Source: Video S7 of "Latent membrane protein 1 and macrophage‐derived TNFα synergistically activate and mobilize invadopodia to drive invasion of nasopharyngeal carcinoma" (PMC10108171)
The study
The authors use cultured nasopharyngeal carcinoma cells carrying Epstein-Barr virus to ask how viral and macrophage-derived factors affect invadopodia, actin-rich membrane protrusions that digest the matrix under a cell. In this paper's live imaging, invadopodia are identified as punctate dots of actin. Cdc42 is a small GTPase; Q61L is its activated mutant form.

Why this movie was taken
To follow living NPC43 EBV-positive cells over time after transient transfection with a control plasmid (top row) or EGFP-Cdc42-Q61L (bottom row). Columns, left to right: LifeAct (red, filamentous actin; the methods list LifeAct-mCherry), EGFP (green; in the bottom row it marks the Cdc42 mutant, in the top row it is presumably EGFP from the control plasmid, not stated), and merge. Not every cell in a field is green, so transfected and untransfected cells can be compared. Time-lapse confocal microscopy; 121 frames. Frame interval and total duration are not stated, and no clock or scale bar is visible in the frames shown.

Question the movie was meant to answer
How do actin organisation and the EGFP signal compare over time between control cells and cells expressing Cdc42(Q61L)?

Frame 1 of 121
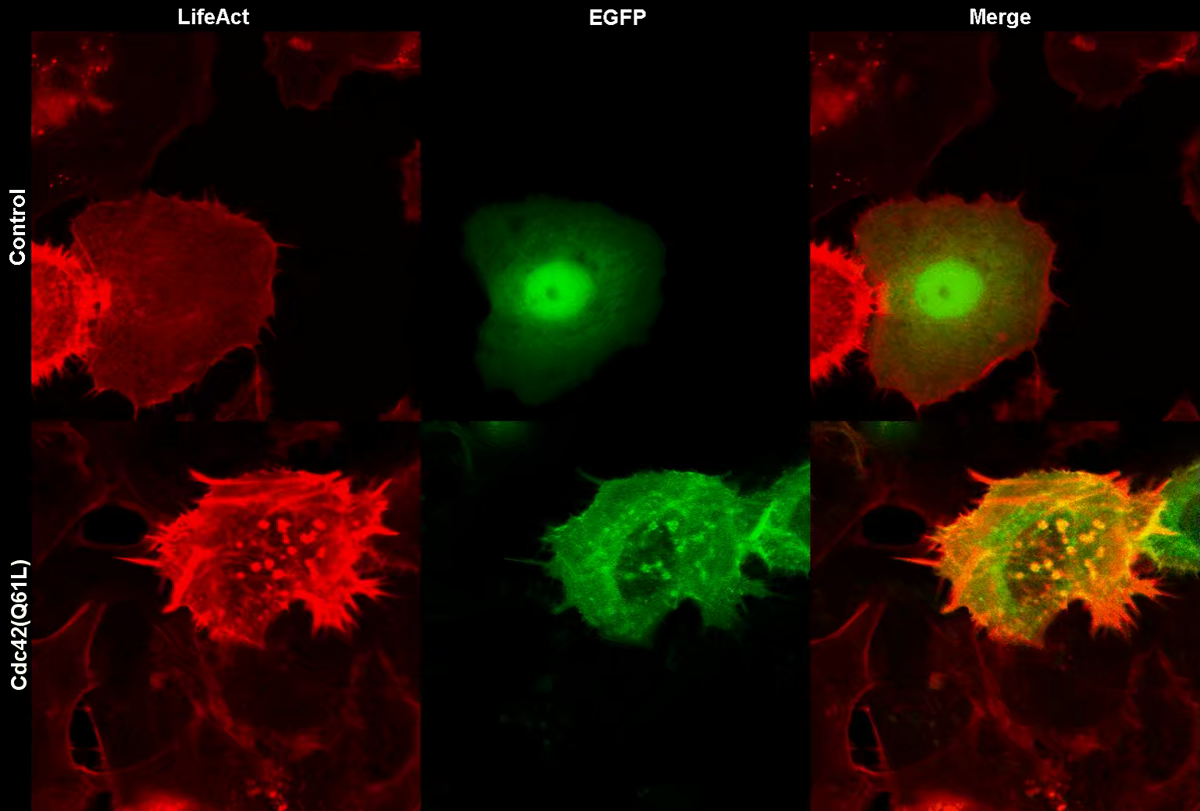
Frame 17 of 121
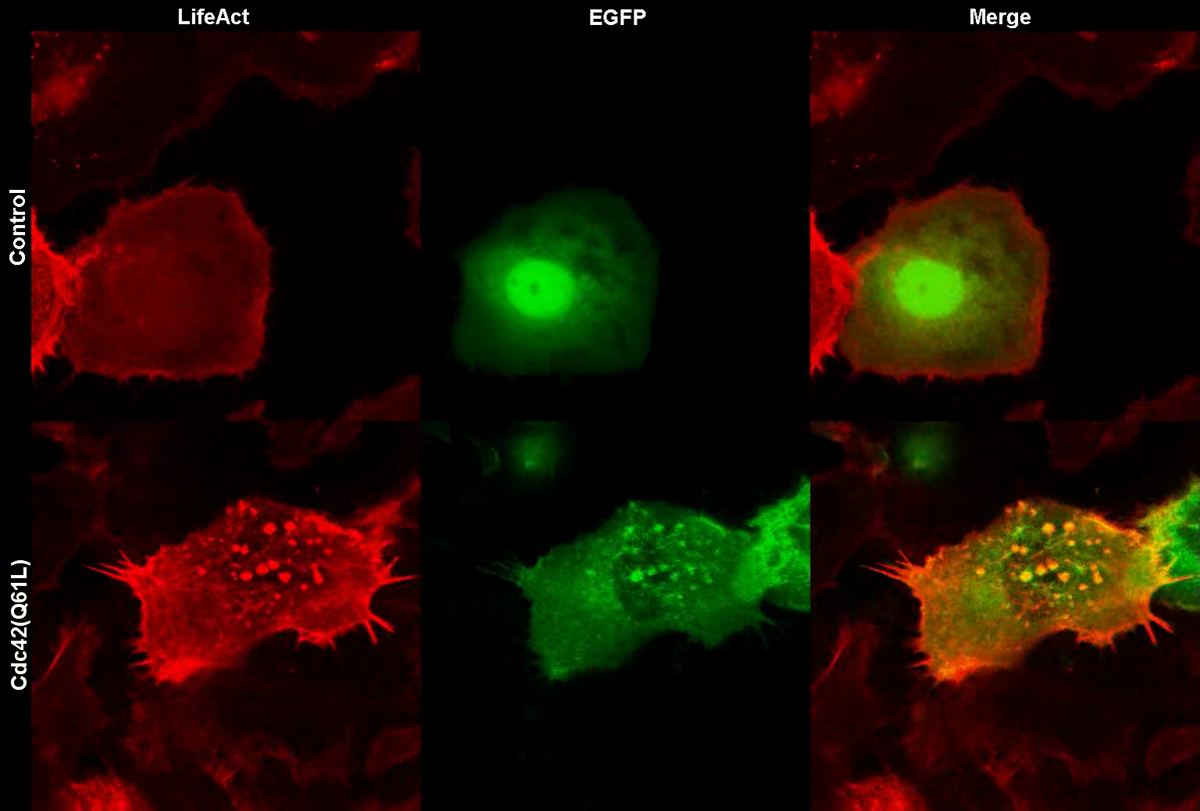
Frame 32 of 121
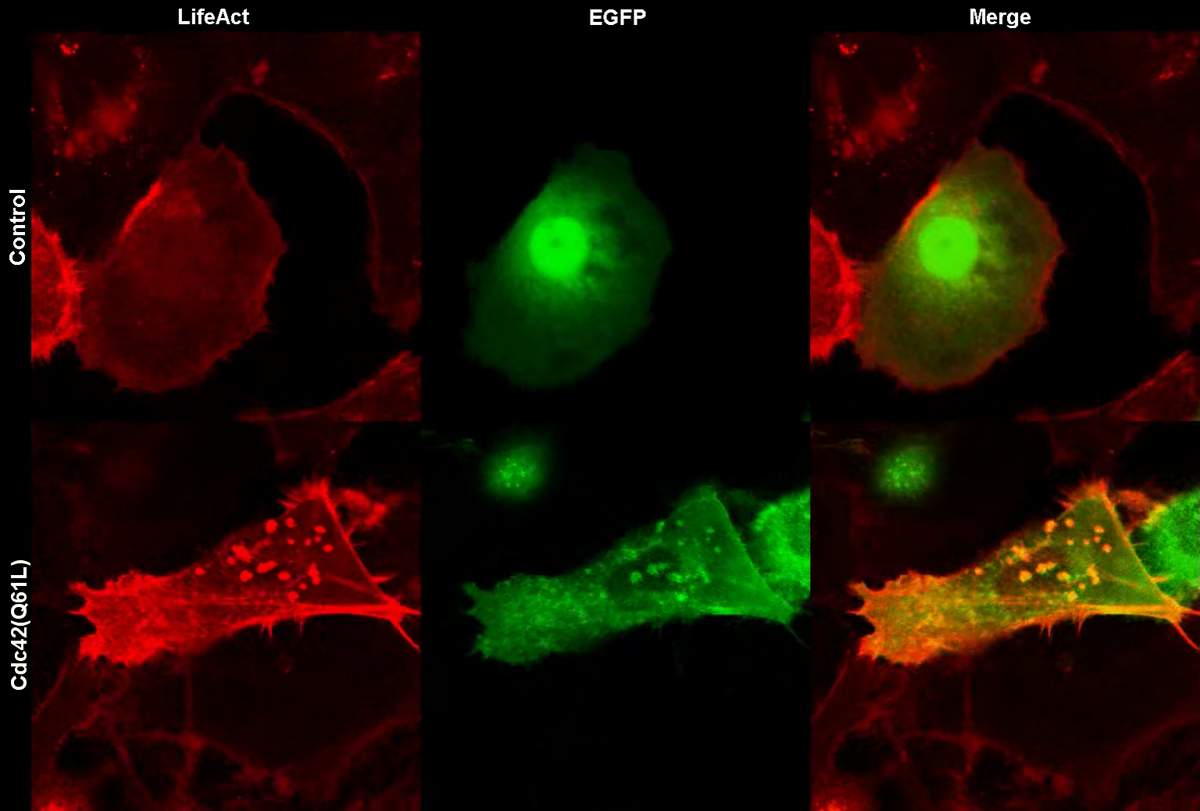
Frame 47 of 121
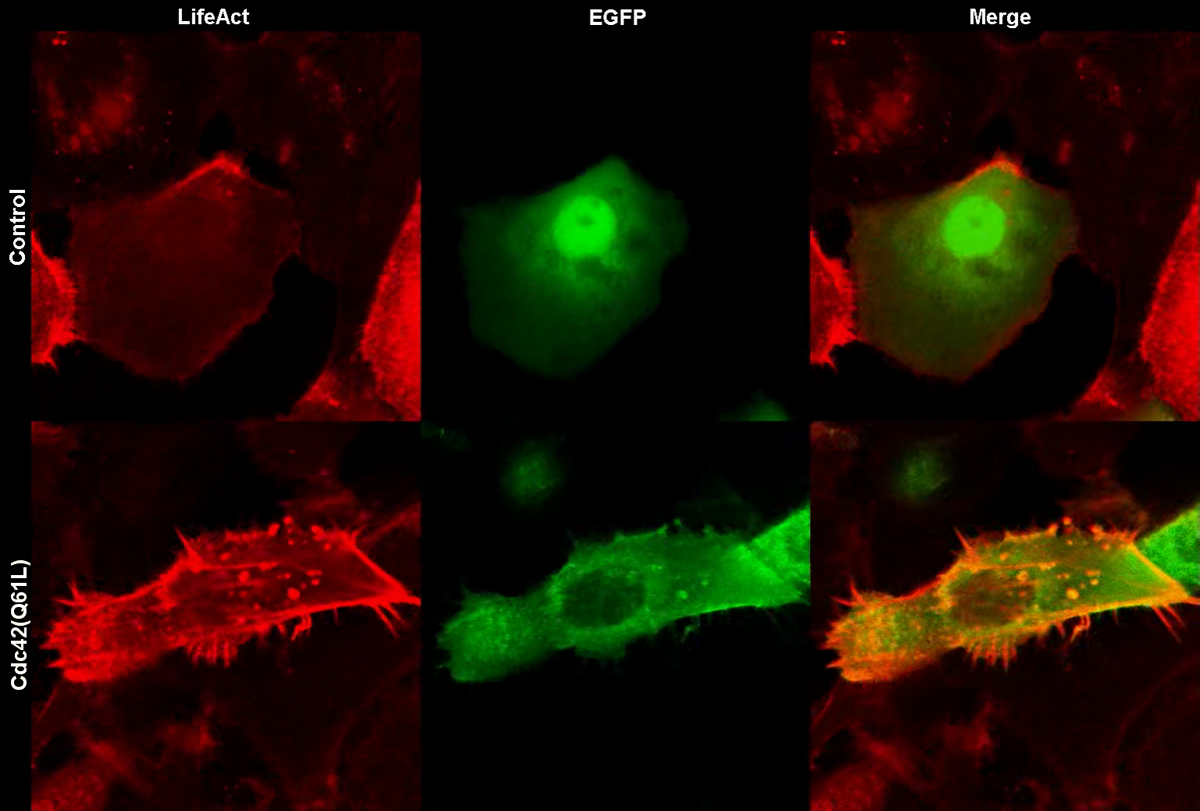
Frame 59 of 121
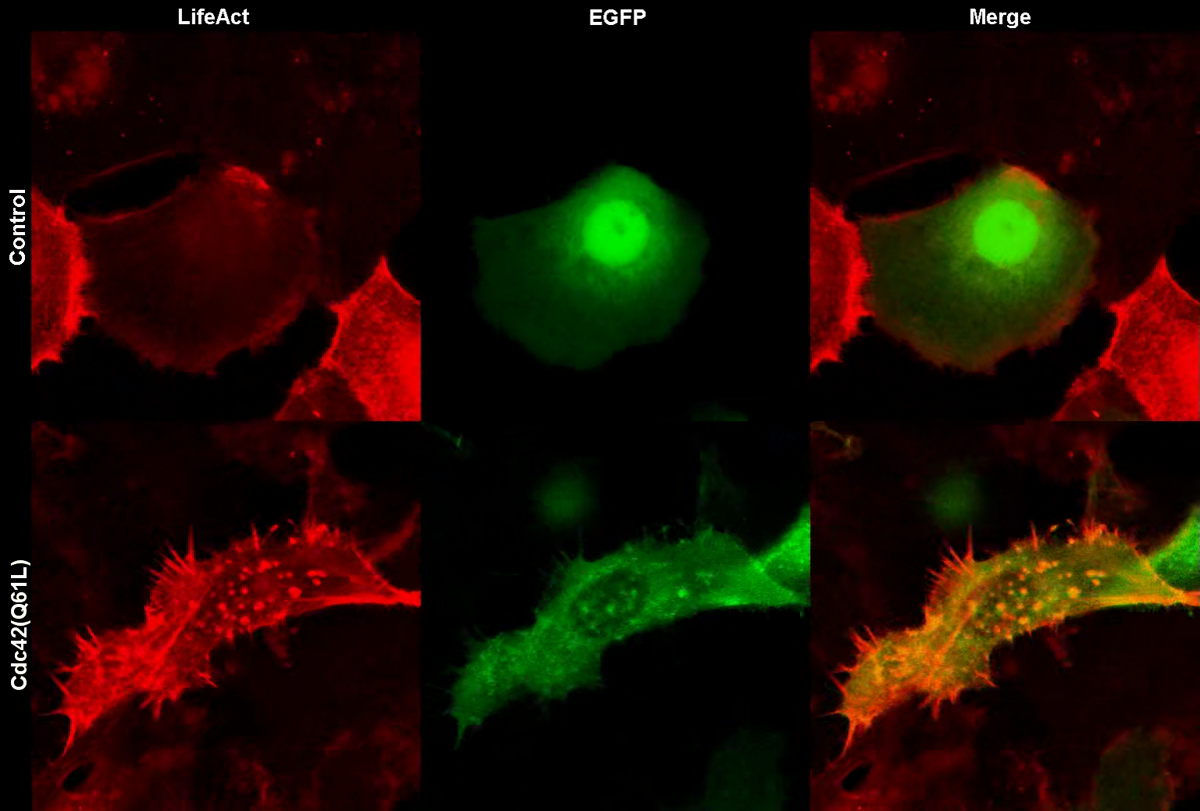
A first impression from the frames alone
Active Cdc42 is widespread but large dots form in one zone only. Seen: EGFP-Cdc42(Q61L) is present through the lower-left lobe and at the cell edge, yet large dots stay in the nuclear/central zone; the lobe shows only spikes and fine specks even when broad (frames 14-38). Inference: a GTPase that cannot switch off does not by itself choose the site, so a second local condition may be needed, such as phosphoinositides, adaptor scaffolds, Src activity, vesicle delivery, membrane tension or pressure from the nucleus.

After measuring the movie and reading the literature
Lasting actin dots avoid a Cdc42-rich lobe
In one cancer cell carrying a permanently active form of the switch protein Cdc42, lasting actin dots start mainly in the middle of the cell near the nucleus, rarely in a broad side lobe that holds just as much of the protein, and then stay fixed in place while the nucleus moves.

What could not be tested comes first: this is one cell, without focal series, gelatin or nuclear dye, and the nucleus was outlined from its EGFP void. The test separating nucleus from cell centre came out against a nucleus-specific claim.

A GTPase that cannot switch off might be expected to make invadopodia wherever it sits. Here it does not. EGFP-Cdc42(Q61L) fills a broad left lobe at least as strongly as the nuclear zone (94 against 84 grey levels, frames 14-38), yet tracked dots are five times sparser (2.7 against 13.7 per 10,000 px). The contrast persists later. Planted dots were found more readily in the lobe (84% against 71%), so its bright actin background does not hide them; a different depth might.

Of 62 dots lasting ten or more unique frames, 47 began inside or within 30 px of the nuclear outline (32 expected) and five beyond 50 px (18 expected). Only 22 began directly inside it. Local Cdc42 level by itself did not discriminate (AUC 0.51), though a modest effect remains in a joint model. At matched nuclear distance the lobe had one birth and the opposite side 12, falling to zero and three when possible track fragments are removed. Distance to the cell centre predicts births as well as distance to the nucleus, and neither can be singled out. Briefer dots follow the rule weakly.

Dots are fixed. In 44 of 44 tracks of 20 or more frames, the dot moved less than the nucleus (median 4 against 56 px). The pattern is stable in laboratory but not nuclear coordinates for up to 20 frames; at 40 frames neither holds. Few dots last longer than 30 frames. The paper already calls single-pathway invadopodia non-moving (Figure 6F).

So the inference that mutant Cdc42 does not by itself choose the site is partly supported. Seen is the mismatch between protein and dots; the second condition is inferred, and its cause untested. EGFP reports total protein, not binding to N-WASP.

The zone is not strict. A fixed Q61L cell in Figure 4D has dots toward one edge, and an LMP1+TNFα cell has them everywhere. One LMP1 cell keeps them central.

The paper prints frames of this movie in Figure 4E but plots no position; Figure 6E shows Q61L again without it. Juxtanuclear invadopodia are known: over 80% in A375 cells, reason unclear (PMC4377574). What remains new is small: in one cell, the central preference survives locked, widespread Cdc42.

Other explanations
1) Lobe dots missed. Background: against, planted dots are found at least as well there. Depth: untested; lobe spikes and specks are sharp. 10%.
2) Dots simply scale with local Cdc42. Against: lobe EGFP is equal or higher and durable births have AUC 0.51. For: partial coefficient 0.39, interval just above zero. A contributor, 10% as main cause.
3) Cell centre rather than nucleus. For: centre distance predicts births as well or better, and the nuclear term loses significance beside it. Equal or better than the nuclear reading; about 50:50 within the favoured explanation. Local edge distance itself has no clear effect.
4) New or leading territory lacks dots because it is young, and the rear keeps old anchored dots. For: anchoring; rear nearly as dense as the nuclear zone; lobe/other-side asymmetry that nuclear distance alone does not explain. Against: contact-age effect is small and negative; births show no clear front/back bias (56% front). Contributor.
5) Nucleus versus Golgi/centrosome. Not separable.

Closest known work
Nearest, PMC4377574 (passages opened): over 80% of invadopodia in A375 melanoma lie under or beside the nucleus, reason called unclear; it cites earlier nucleus/Golgi reports; LINC knockdown did not significantly change formation. Same: juxtanuclear placement. Left as new: in one cell, the placement persists with locked, widespread Cdc42, and durable births are barely predicted by local Cdc42 level.
PMC10108171 (source, passages opened): active Cdc42 induces invadopodia; single-stimulus invadopodia are stationary. Left as new: the position analysis only.
PMC6015082 (abstract only): LINC/Lis1, centrosome-centred MT1-MMP stores and invadopodia at confining fibrils; a candidate local condition.
PMC8756770 (searched passages and abstract): Cdc42 activation at degradative invadopodia, its GAP excluded; no Q61L hit.
PMC11933580 (abstract only): local PI(3,4,5)P3 and VAV1 activate Cdc42 at macrophage podosomes.
PMC5273811 (passages opened): CIP4/N-WASP in NPC invadopodia; no location result found.

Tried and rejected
Plain blob detection also caught spikes and fibres, replaced by a disc-minus-annulus contrast. Repeat removal was incomplete at 105 frames, then 101. Births of all tracks >=4 frames: weak. Independent-birth p-values replaced by time-block resampling. My earlier claim that the nucleus itself sets birth sites was withdrawn after the cell-centre test. Dots carried with the nucleus: rejected up to lag 20; uninformative at lag 40. A long trail left behind as the general rule: not supported, few tracks are that long, and median nuclear distance rose only from 11.6 px at birth to 14.8 px at death (tracks >=10). Front/back bias: none clear.

